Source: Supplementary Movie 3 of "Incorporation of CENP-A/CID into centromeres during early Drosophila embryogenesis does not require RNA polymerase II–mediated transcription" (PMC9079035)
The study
The authors inject living syncytial Drosophila melanogaster embryos with inhibitors of RNA polymerase II transcription (alpha-amanitin or triptolide), or with the solvent alone, and measure the centromeric histone H3 variant CID (CENP-A) at centromeres during the rapid early nuclear cycles (NCs).

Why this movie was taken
It is the solvent control for the triptolide experiment. The embryo was injected with DMSO only, before the end of NC6, and filmed later, starting in interphase of NC11. Green is CID-EGFP, marking centromeres; white is histone H2Av-mRFP, marking chromatin. Both are maternally provided. Single panel, spinning disc confocal, 100x objective, 25 °C; stacks of 30 planes 0.5 µm apart, one every 60 s. The movie is probably a projection of these, though this is not stated. The printed clock runs from 0:00:00 to 1:50:00, read here as h:min:s (110 min), which fits 111 frames at 60 s. Scale bar 5 µm.

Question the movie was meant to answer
After injection of solvent alone, how do the nuclei and their centromeric CID-EGFP signals behave over the syncytial blastoderm cycles?

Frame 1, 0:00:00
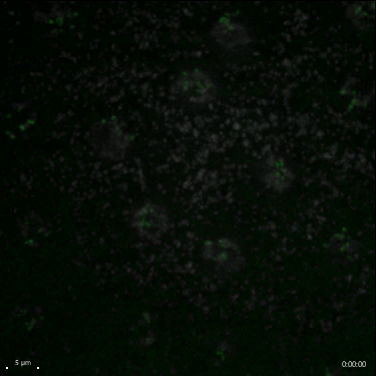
The embryo is a syncytium nearing its next mitosis, in NC10 or NC11 (the background says NC11; one frame cannot confirm it): its nuclei share one cytoplasm and are not yet separated by cells. Each nucleus, roughly 6 µm across, holds uneven, fibrous H2Av-mRFP, often thickened along a ragged rim, as expected in late interphase or early prophase; separate chromosomes are not yet resolved. CID-EGFP forms several small foci per nucleus, often gathered toward one side. This fits the Rabl arrangement, in which centromeres stay grouped where anaphase pulled them; some centromeres probably share a focus.

The specks between nuclei may be H2Av stored on lipid droplets, known from other work as a maternal histone depot, or yolk autofluorescence; this frame cannot separate them.

Such nuclei normally alternate S phase and mitosis with almost no gaps, run by maternal proteins and mRNAs, and the cycle lengthens until the long NC14 interphase. Each replication shares existing CID between sister centromeres, so new CID must be loaded every cycle; earlier work in these embryos places loading around mitotic exit [PMC3531477]. The study asks whether loading needs RNA polymerase II transcription. This DMSO-only embryo provides the baseline, showing whether injection and solvent alone leave division and centromeric CID intact. One frame cannot yet show either.

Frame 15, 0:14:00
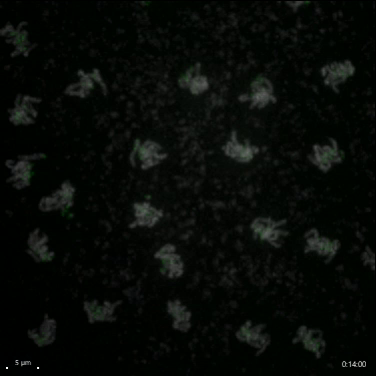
The nuclei finished one mitosis, passed through a short interphase and have entered the next mitosis. The study's triptolide embryo, whose last division its legend calls mitosis 14, divided early on at the same pace; counting back makes this first division probably mitosis 10, one earlier than stated. Chromatin was compact by 0:02. By 0:05 about twice as many nuclei lay in telophase pairs, with CID-EGFP capping the poleward end of each, where spindle microtubules had pulled the centromeres. That directly supports the Rabl explanation.

The daughters then rounded and swelled until about 0:09, probably by nuclear import, while H2Av spread and centromeres separated into distinct foci. Replication presumably occurred here, in NC11. Chromatin became textured at 0:12, and now H2Av marks individual condensed chromosome arms, probably in late prometaphase.

CID foci were brightest around telophase and are much fainter now. Loading at mitotic exit followed by sharing between sisters could contribute, but tight clustering, focus and display scaling could too. Synchronous division shows that DMSO injection has not blocked the cycle.

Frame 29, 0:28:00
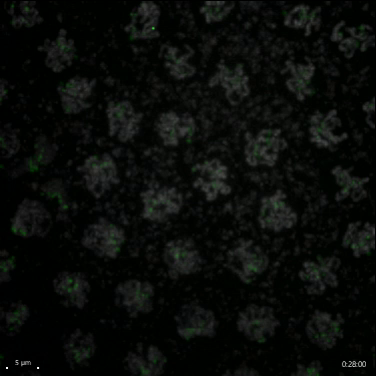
The nuclei finished the NC11 mitosis, passed through NC12 interphase and are condensing chromosomes again. By 0:16 sister chromatids had separated, roughly doubling the nuclei, with CID-EGFP capping each poleward end while chromosome arms trailed. Segregation failed locally: at 0:17 a chromatin thread still joined nuclei in one crowded, irregular group, and another sister pair stayed fused as a dumbbell, with CID at both ends and H2Av between, before fading by 0:19.

From 0:19 to 0:23 most daughters swelled as H2Av became diffuse, and the single CID cluster opened into foci that stayed on one side. Chromatin grew patchy by 0:26 and H2Av now resolves individual arms, probably late prophase or prometaphase. Some nuclei are more condensed than others across the field, suggesting a mitotic wave, probably of Cdk1 activity.

CID foci again peaked near telophase and faded towards mitosis. This repetition makes random focus drift a poorer explanation, but loading, clustering and dilution between sisters remain unseparated.

Two neighbouring nuclei from the bridged group now show little H2Av but retain CID. They may be sinking from the cortex, as defective nuclei do in other work. Elsewhere, division remains orderly after DMSO.

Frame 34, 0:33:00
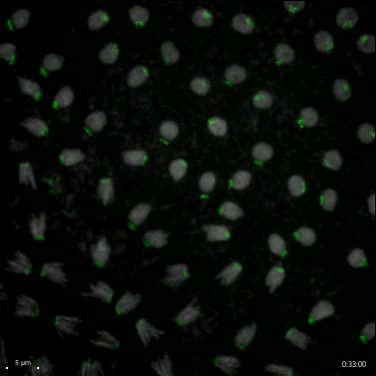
The nuclei completed the NC12 mitosis and are forming their NC13 daughters. Chromosomes gathered into compact plates by 0:30, and sister chromatids separated from 0:31 as, presumably, APC/C destroyed cohesin's protection. A clear mitotic wave crosses the field: nuclei on the leading side are already round and smooth, while those on the lagging side still trail chromosome arms in late anaphase, roughly a minute or so behind.

CID-EGFP, faint on the plates, became a bright poleward cap within about two minutes. Spindle forces bring the centromeres together, so clustering must contribute to this rise; loading at mitotic exit could add to it. The whole nuclear layer has begun to flow toward the leading side, about 4 µm in the last minute. Some CID caps therefore seem to sit outside the chromatin, all shifted the same way whichever pole they face; motion between the two exposures explains this better than detached centromeres.

The two weak nuclei formed no clear daughters here; fading CID remnants support their loss from the cortex. Neighbours divided normally after DMSO.

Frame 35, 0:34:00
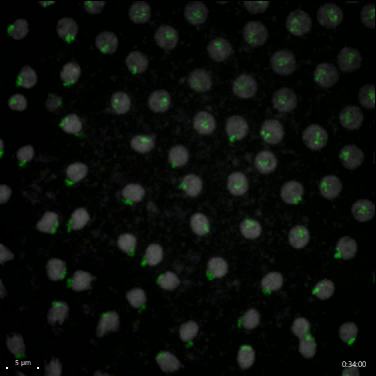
The nuclei are leaving telophase and rebuilding as NC13 interphase nuclei. On the lagging side, most chromosome arms have drawn into compact, smooth bodies within a minute. On the leading side, nuclei have swollen to about 4 µm and H2Av is dimmer, as expected if decondensing chromatin spreads through a volume enlarged by nuclear import. The tight CID-EGFP cap is opening there into several foci, so the mitotic wave persists as a gradient in nuclear reassembly.

The whole nuclear layer moved together by about 9 µm toward the leading side, twice as fast as in the minute before. Post-mitotic cortical flow, known in other embryos, probably explains this, though embryo drift could too.

Two nuclei now touch. Their CID lies near the contact, whereas a sister bridge should join the opposite sides, so these are probably non-sisters brought together.

Allowing for the movement, one weak remnant persists as a dim, rounded nucleus retaining CID; its loss, suggested earlier, is not complete.

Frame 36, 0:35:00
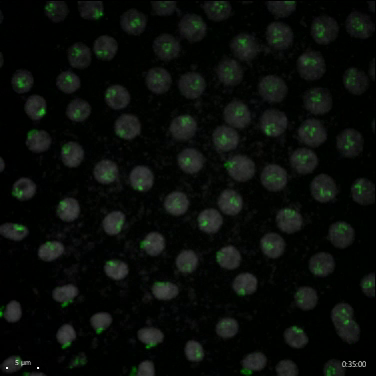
The NC13 nuclei keep rebuilding, and the lagging ones are catching up. The last ragged telophase bodies have become smooth ovals, and the intermediate nuclei are now round. Leading nuclei have grown from about 4 to 4.5 µm across, roughly 40% more volume if spherical, while H2Av dims. This fits continued import through re-formed envelopes and decondensing chromatin.

As the spindle's pull ends, the CID-EGFP caps open into separate foci or arcs, earliest in the leading nuclei. They remain grouped, so Rabl organisation persists. Opening alone could lower peak brightness without any CID loss.

The layer moved another 6 µm or so; shift between channel exposures may explain CID appearing outside some nuclei.

The touching nuclei stayed together through this movement and now press along a broader contact; fusion or mere overlap is unresolved. The dim nucleus is no longer recognisable between its former neighbours, which have drawn closer, so it has probably sunk after all.

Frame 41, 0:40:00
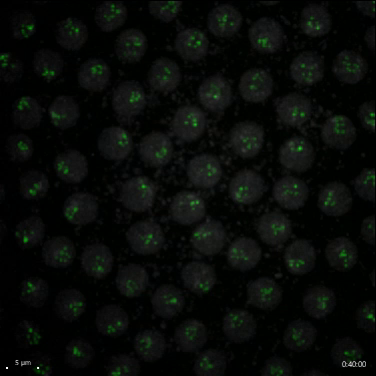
The nuclei have caught up with one another and are now a nearly uniform NC13 interphase layer. The last telophase bodies rounded within about two minutes, and most nuclei reached roughly 5.3 to 5.5 µm across. Growth slowed after about 0:38, as if envelope supply or import had become limiting. H2Av-mRFP is fainter but smooth, consistent with chromatin spreading through the larger volume, though bleaching may contribute.

CID-EGFP arcs have resolved into several distinct foci, often four to seven per nucleus. They remain grouped, so centromeres spread locally without losing Rabl organisation. No obvious loss of CID accompanies this opening.

The layer's flow reversed. After its run toward the leading side, it turned after 0:35, moved back fastest between 0:36 and 0:37 (about 6 µm) and nearly stopped by 0:39, having returned about 13 µm. A recoil argues against simple embryo drift and suggests that the cortex or the microtubule arrays between nuclei were strained and relaxed. CID now lies inside the nuclei, supporting motion between channel exposures as the cause of the earlier offset. The touching pair reached the field's edge, leaving fusion unresolved.

About nine minutes after sister separation, interphase is not yet visibly longer than NC12, whose chromatin became patchy around ten minutes.

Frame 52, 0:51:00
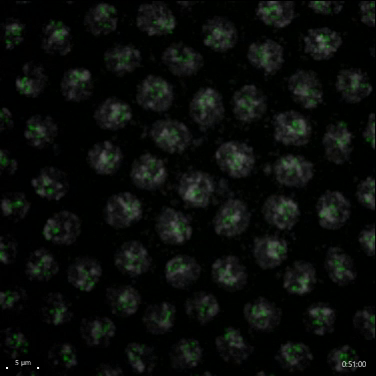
The nuclei have run through interphase and are condensing chromatin for another mitosis. From 0:42–0:44 brighter H2Av patches appeared, often beside CID-EGFP foci, probably compacting pericentromeric heterochromatin. Patchiness then spread, and by 0:51 nuclei show clumps, short strands and ragged outlines, suggesting prophase; no metaphase plates are visible.

Condensation about 20 minutes after sister separation, with nuclei still 7–8 µm apart, fits NC13 better than the long, more crowded NC14, and agrees with counting the first division as mitosis 10.

The cycles have lasted roughly 11, 15 and now at least 20 minutes. In other work, slower replication, especially of satellite DNA, and Chk1 restraint of Cdk1 produce this lengthening, and DMSO has not visibly prevented it.

CID foci have dimmed and become less distinct for a third time as mitosis approaches. Sharing between sisters fits, but spreading and bleaching could contribute.

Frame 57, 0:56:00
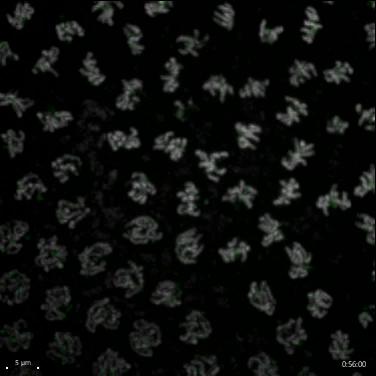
The nuclei have passed from prophase into prometaphase and, on the leading side, nearly metaphase. Between 0:52 and 0:54 patchy chromatin compacted into H2Av threads, many tracing the nuclear outline as if still held by the envelope. From 0:55 leading nuclei collapsed these threads into short bars with projecting arms, as expected when spindle microtubules capture and align chromosomes. Lagging nuclei still hold open rings of threads, about two minutes behind; this gradient again suggests a wave of Cdk1 activation. No sister chromatids have separated, 25 minutes after the last separation, supporting the NC13 staging.

CID-EGFP has almost disappeared from view as H2Av sharpens. Centromere clusters breaking into single, sister-split centromeres probably contributes, so this need not mean CID loss; the next telophase should show whether it recovers.

A few nuclei faded while neighbours condensed, one leaving a small H2Av remnant with weak CID. They may be sinking, but most nuclei progress normally after DMSO.

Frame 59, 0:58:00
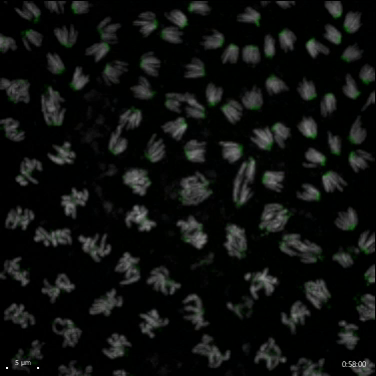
The nuclei are entering anaphase in a wave, as APC/C presumably triggers cohesin cleavage. At 0:57 only the nuclei on the leading side had separating sisters. A minute later more than half the field had divided into daughter sets, and the front had advanced roughly 20 µm. Ahead of it, nuclei that were rings of threads at 0:56 have compacted into prometaphase or metaphase figures. Near the front, H2Av still spans both poles as stretched arms, consistent with anaphase arms not yet disentangled rather than necessarily a lasting bridge.

CID-EGFP answers the last note's question: it returns as scattered foci at opposite ends in early anaphase, then tightens into poleward caps, arms trailing. The near-disappearance was therefore not loss of centromeric CID. Such rapid recovery favours spindle-driven clustering, though loading, which other work in these embryos places around anaphase, could add to it.

A few faint, disorganised chromatin masses remain among normally dividing neighbours, so failures after DMSO look isolated.

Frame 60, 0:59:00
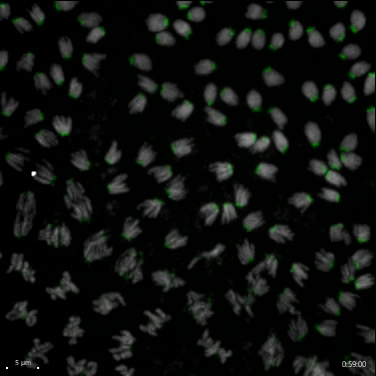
The anaphase wave keeps moving across the syncytium, advancing another 10–15 µm, so neighbouring nuclei show successive steps of mitotic exit. Leading daughters have drawn their arms into smooth telophase ovals in about a minute, probably as Cdk1 targets are dephosphorylated and envelopes begin to re-form. Behind them, sister sets have moved apart, some pairs from about 6 to 10 µm, which suggests spindle elongation. The last nuclei still hold prometaphase or metaphase figures.

The figure whose H2Av spanned both poles at 0:58 is gone without a remaining strand, so its arms probably did disentangle; similar figures now lie in the newest anaphases.

CID-EGFP caps are tighter and brighter on the leading nuclei and barely visible on unseparated chromosomes. This again follows anaphase progress, but clustering and loading remain inseparable.

One small, weak chromatin mass has become a brighter, drawn-out strand with little CID, possibly a failing nucleus pulled by spindle forces. Its neighbours divide normally.

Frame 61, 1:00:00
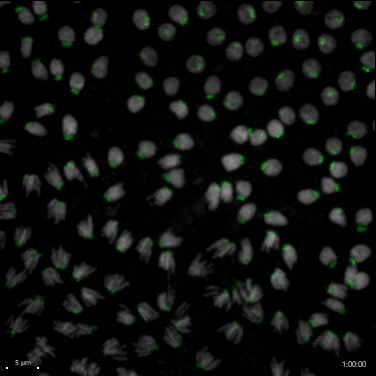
The nuclei are leaving mitosis on a fixed schedule, staggered by the wave. The anaphase front has swept about 15 µm further, so almost all sisters have separated and only a few unseparated figures remain on the lagging edge. Telophase rounding follows at a similar pace, roughly 1.5 to 2 minutes behind. Leading nuclei have become dimmer spheres about 3 µm across, as expected if envelopes have re-formed and import is swelling them. By this count, these are the first NC14 nuclei.

CID-EGFP caps are bright throughout telophase and already opening into foci in the leading nuclei, as after the previous division.

The layer is shifting about 2 µm toward the leading side, so post-mitotic flow seems to be starting again. Many CID caps trail outside their nuclei, fitting motion between channel exposures.

The drawn-out strand is no longer recognisable, leaving its fate unclear. One crowded group has tangled chromosome arms from neighbouring sets, and a faint H2Av thread links one separated pair, so either could yet fail.

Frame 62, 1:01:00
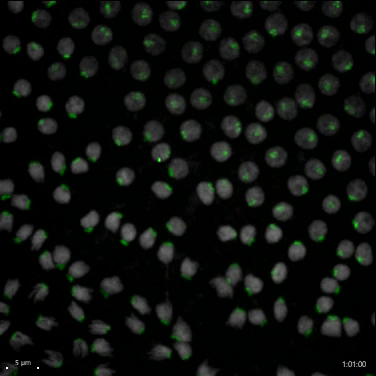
The nuclei are now almost all past sister separation, and the wave continues as nuclear rebuilding. Only the lagging edge still shows ragged late-anaphase arms. Leading nuclei have swollen from about 3 to 3.6 µm while H2Av dims, fitting import and decondensation.

CID-EGFP is moving from the nuclear rim to lie over the disc as compact clusters or short arcs. Swelling could bury the cap, but the centromere side may also be turning toward the embryo surface, the orientation known from other NC14 embryos; a projection cannot show depth.

Several nuclei that touched a minute ago have moved apart and the spacing is more even, probably because microtubule asters keep neighbours separated. The tangled group has largely resolved into distinct daughters, though one ragged body still abuts a neighbour.

The thread-linked sisters have moved from about 6 to 9 µm apart, with faint H2Av tails still pointing at each other, suggesting late-resolving chromosome arms. Whether they remain connected is unclear.

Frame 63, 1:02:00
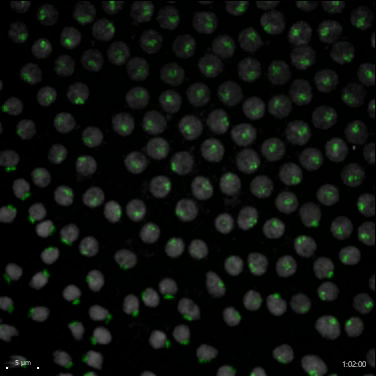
The nuclei are now all reassembling after mitosis, and only one or two at the lagging corner still have ragged outlines. Leading nuclei have grown from about 3.6 to 4 µm, roughly 40% more volume if spherical, and H2Av is dimmer, so import and decondensation continue at much the pace seen after the previous division.

CID-EGFP caps are opening into clusters of two to four foci inside the leading nuclei, while lagging nuclei keep tight poleward caps. Several caps there lie just outside their nuclei, nearly all displaced the same way, which suggests flow is now stronger on the lagging side.

The thread between the separated sisters is no longer visible, but the two have come back from about 9.6 to 6.4 µm apart. The general inward flow could do this, yet a bridge too thin to see could also be holding them, so the thread need not have resolved. The ragged body has smoothed into a teardrop pointing away from its CID, as if late arms are still retracting. One rounded nucleus is clearly larger than its neighbour, about 4 versus 3 µm; merged or missegregated chromatin is possible, but DNA content is unmeasured.

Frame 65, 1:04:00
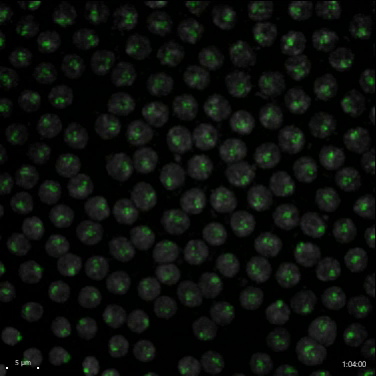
The NC14 nuclei are rapidly evening out as interphase rebuilding reaches the lagging side. There, ovals and teardrops rounded up and grew from about 2.7 to 3.5 µm while H2Av dimmed. Leading nuclei have nearly stopped growing at 4.1–4.3 µm, below the 5.3–5.5 µm of the previous cycle, perhaps because maternal import and envelope components now serve twice as many nuclei. A few show faint H2Av patches, possibly early heterochromatin.

CID-EGFP caps have opened into groups of foci lying within most nuclei; only the last lagging ones keep rim caps.

The layer is converging rather than shifting as one: lagging nuclei moved inward while leading ones moved back about 1 µm per minute toward them, so spacing has tightened and some now touch. The sisters once linked by a thread are among these, pressed together since 1:03 with CID on their far sides; crowding may have done this, or an unresolved bridge.

The large nucleus has an equally oversized partner, about 4.5–4.8 µm. At 1:02 their CID lay on opposite far sides, as in sisters, so a parent with excess DNA is more likely than a fusion after this mitosis.

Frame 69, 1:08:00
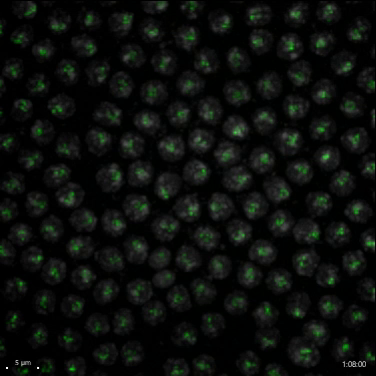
The nuclei are reorganising chromatin within the NC14 interphase. From 1:05, first on the leading side, smooth H2Av broke into patches, often beside CID-EGFP foci, and by 1:08 nearly all nuclei are mottled with slightly scalloped outlines. Compacting pericentromeric heterochromatin is the likeliest cause, since NC14 is when stable heterochromatin forms in other work. Patchiness came about 7–9 minutes after separation, against 11–13 last cycle; prophase seems unlikely this early, but only later frames can exclude it.

Leading nuclei remain near 4.1–4.3 µm while lagging ones reached about 3.8–4 µm, so growth has plateaued. Convergence has relaxed: touching neighbours moved apart and spacing evened. CID foci stay grouped within each disc, probably near a forming chromocentre, without obvious loss.

Two neighbouring nuclei stayed smooth, with weak CID, and shrank from about 4 to 3.5 µm. These are the sisters that the chromatin thread had linked, so their shared fault probably dates from that incomplete separation; broken or lagging DNA could trigger it, though nothing here reports damage. Their neighbours look normal. One of the oversized pair remains clearly large, at about 5 µm.

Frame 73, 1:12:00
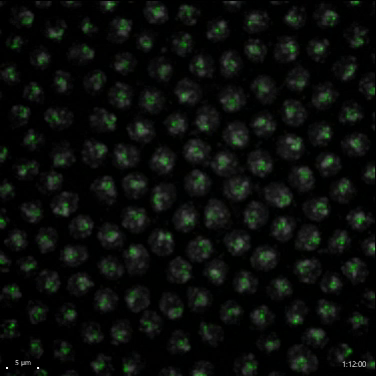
The NC14 nuclei stay in interphase while their chromatin keeps separating into compact and open regions. H2Av patches now stand out more clearly, often beside CID-EGFP clusters, above dimmer, scalloped peripheries, consistent with pericentromeric heterochromatin gathering into a chromocentre. No threads or rings of condensed chromosomes have formed, so prophase is unsupported, but at about 12–14 minutes after separation a further mitosis cannot yet be excluded by timing alone. Most diameters are little changed, so net nuclear growth remains paused.

CID foci stay grouped and bright, with no obvious loss of centromeric protein.

The two smooth sisters shrank and vanished by about 1:11, one by 1:10, leaving only a brief CID speck, and their neighbours drew into the gap. Sinking from the cortex is the best explanation; loss of both daughters of one thread-linked division points to a segregation fault, and other work links such loss of damaged nuclei to Chk2 and centrosome failure. Another nucleus has shrunk from about 4 to 3 µm and may follow. The largest nucleus, about 5 µm, persists.

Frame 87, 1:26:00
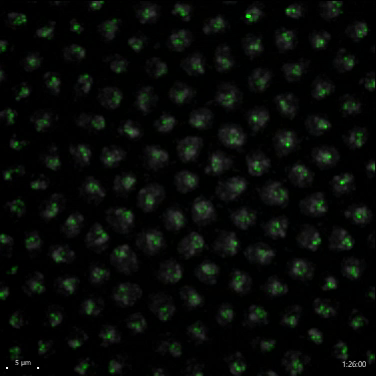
The nuclei are holding in a long interphase, which settles the staging. Sisters separated about 26 to 29 minutes ago, yet no H2Av threads, rings or plates have formed, whereas by this age the previous cycle had reached mitosis. This is therefore very probably NC14, in which other work shows that Cdc25 loss and late satellite replication hold off division.

Nuclear outlines have narrowed slightly, from about 4.2 to 3.9 µm in the typical nucleus, with mottled H2Av and ragged edges. This fits the start of nuclear elongation along the inward axis, known from NC14 in other work, though a projection shows only the width and dimming may exaggerate the change. CID-EGFP foci stay grouped, now often as a few sharper points beside brighter H2Av, consistent with centromeres gathering around a chromocentre. CID shows no obvious decline without a new mitosis, although brightness here is not a measure of amount.

Loss continues in scattered nuclei: one small nucleus gradually faded to a CID remnant with little H2Av, and two others shrank to compact bodies about 2.5 µm across. They may be sinking or collapsing, while most neighbours look unaffected.

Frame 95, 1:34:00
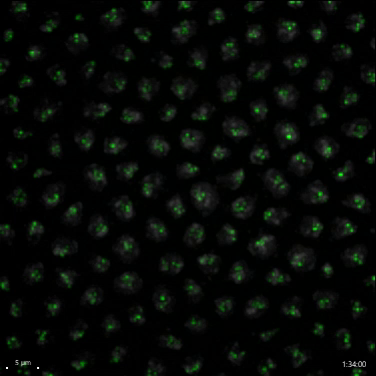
The nuclei continue through the long NC14 interphase, now 34–37 minutes after sister separation, with no threads or plates. Their outlines keep narrowing, to about 3.7 µm, and become more angular and lobed, while neighbours shift slightly from minute to minute. In other work, growing microtubules push on NC14 envelopes during cellularisation, making them fluctuate and stirring chromatin, and nuclei elongate inward; both would fit narrower, deformed outlines here, though a projection hides the length.

CID-EGFP foci rearrange within their clusters, merging and separating again, yet stay together beside patchy H2Av. Centromeres are therefore mobile around a probable chromocentre, and changing focus counts need not mean gain or loss of CID. No general decline is obvious.

Scattered nuclear loss continues. One small nucleus has lost nearly all H2Av, leaving a CID fleck; both compact bodies persist, smaller or dimmer. An elongated nucleus kept its size until about 1:31, then became narrower, dimmer and tear-shaped: possibly early failure, or tilting. Most neighbours remain intact.

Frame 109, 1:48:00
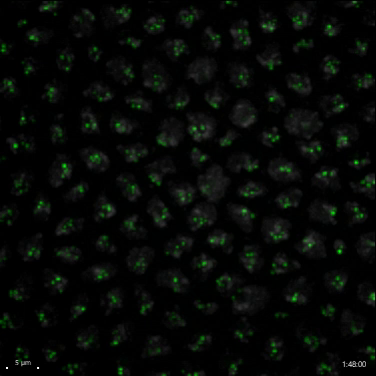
A few nuclei break from the NC14 pattern, swelling while their centromeric signal fades. At least three, one of them the largest in the middle of the field for over ten minutes, kept distinct CID-EGFP foci until 1:43, then within about two to five minutes showed broad, faint H2Av and almost no foci. They now measure about 5.5–6 µm, and one or two rounded neighbours are losing foci too. Their total CID signal falls to a small fraction while their H2Av is kept, so this is not simply fading of the whole nucleus.

In the study's buffer-injected embryo, similar pale nuclei without clear foci appear at the same age, within ten minutes before the ventral furrow opens. The change therefore probably belongs to early gastrulation movements, in which nuclei shift, turn and deform and centromeres may leave the imaged depth. Early preparation for mitosis is less likely, as no condensed threads form. CID eviction cannot be inferred.

Most nuclei remain in interphase 48–51 minutes after separation. They have become broader, about 4.1 µm, and more lobed, with clustered CID beside patchy H2Av, so the general centromeric signal persists after DMSO.

The tear-shaped nucleus widened again and kept CID, making tilting or deformation likelier than failure. One compact body still persists.

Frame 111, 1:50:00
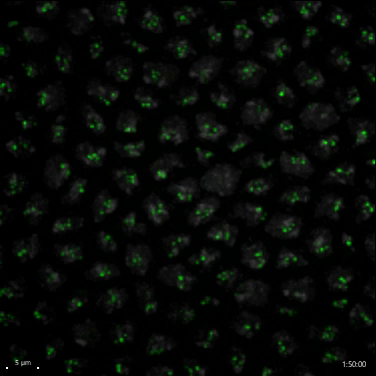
The nuclei remain in NC14 interphase, 50–53 minutes after sister separation, with no condensed threads. The swollen nuclei mostly change shape rather than grow: one goes from elongated to round to elongated along another axis, reaching 6.5 µm in length, so they are still being deformed.

Their CID-EGFP foci are not simply lost. One swollen nucleus shows a single focus at 1:49 that is gone at 1:50, while two others regain weak foci. This favours centromeres shifting in depth or dispersing over CID loss. At least one more nucleus loses its clear foci within two minutes, so the change is spreading, as it does in the buffer-injected embryo just before its ventral furrow. Gastrulation movement is thus likelier than failing nuclei, although no furrow is seen here by the last frame. Most neighbours keep clustered CID.

Overall, this DMSO-injected embryo divided four times at lengthening intervals, then paused in NC14. CID signal recovered after each mitosis, giving the baseline for triptolide, although brightness alone cannot separate new loading from clustering. Nuclear losses stayed scattered, and some followed visible chromatin bridges.

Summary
The syncytial nuclei share cytoplasm, so maternal Cdk1 and APC/C activity can spread among them as waves. Sisters separated around 0:03–0:05, 0:16, 0:31–0:33 and 0:57–1:01. Intervals lengthened from about 11 to 15 to 26 minutes, as known from slowing replication and checkpoint restraint of Cdk1. No further mitosis occurred in the next 50 minutes, so the final stage is very probably NC14 and filming began in late NC10.

In each mitosis, chromosomes condensed, aligned and separated. CID-EGFP, faint on condensed chromosomes, became tight poleward caps as the spindle pulled centromeres together. Swelling daughters then opened the caps into grouped foci, retaining Rabl organisation. After the third division the nuclear layer flowed almost 20 µm toward the leading side, then recoiled about 13 µm. From 1:05, H2Av became patchy beside CID, probably forming pericentromeric heterochromatin. NC14 outlines narrowed from about 4.4 to 3.7 µm by 1:34, then broadened and became lobed. A few swollen nuclei lost clear foci late, while scattered nuclei had shrunk or vanished. Most nuclei kept clustered CID at 1:50.

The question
The movie answers this clearly for nuclear behaviour and partly for CID. After DMSO, most nuclei completed four orderly divisions, best shown at 0:28–0:35 and 0:51–1:04, then held interphase to 1:50. CID-EGFP dimmed before mitosis and returned as bright caps each time (0:33, 0:59), staying visible as clusters in most nuclei through the pause (1:08, 1:50). Solvent therefore did not abolish division or visible centromeric CID. The movie cannot say how much CID was loaded, because clustering alone brightens foci, while depth, bleaching and display scaling also matter. It contains no triptolide embryo. In the study's separate triptolide movie the early divisions run at a similar pace but a further, abnormal mitosis follows about 40 minutes after the last normal one; this embryo shows none.

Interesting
1. The stated start in NC11 is probably one cycle too late. Four divisions from NC11 would end in NC15, yet the last interphase is long, mottled and undivided, like NC14 in the buffer-injected embryo. The triptolide movie has the same NC11 start in its legend but shows five divisions ending in mitosis 14, so it too began in NC10 (fairly sure). Whole-embryo counts and a membrane marker would confirm it.

2. Chromatin bridges preceded nuclear loss. A bridged group at 0:17 left two weak nuclei that later disappeared, and a sister pair linked by a thread at 1:00–1:01 came back together, stayed smooth, shrank and vanished by 1:11. Loss is fairly certain; that the bridge caused it is a guess. Injection stress or prior damage could underlie both. Depth views, centrosome and DNA-damage markers, and uninjected controls would test it.

3. Several nuclei swelled from about 1:44 as their CID foci faded but H2Av stayed, and some later regained weak foci. The buffer-injected embryo shows similar nuclei shortly before its ventral furrow, so early gastrulation movement that shifts or turns nuclei is likelier than CID loss or failure (moderately sure). Longer filming, depth-resolved total CID and phospho-H3 staining could distinguish these.

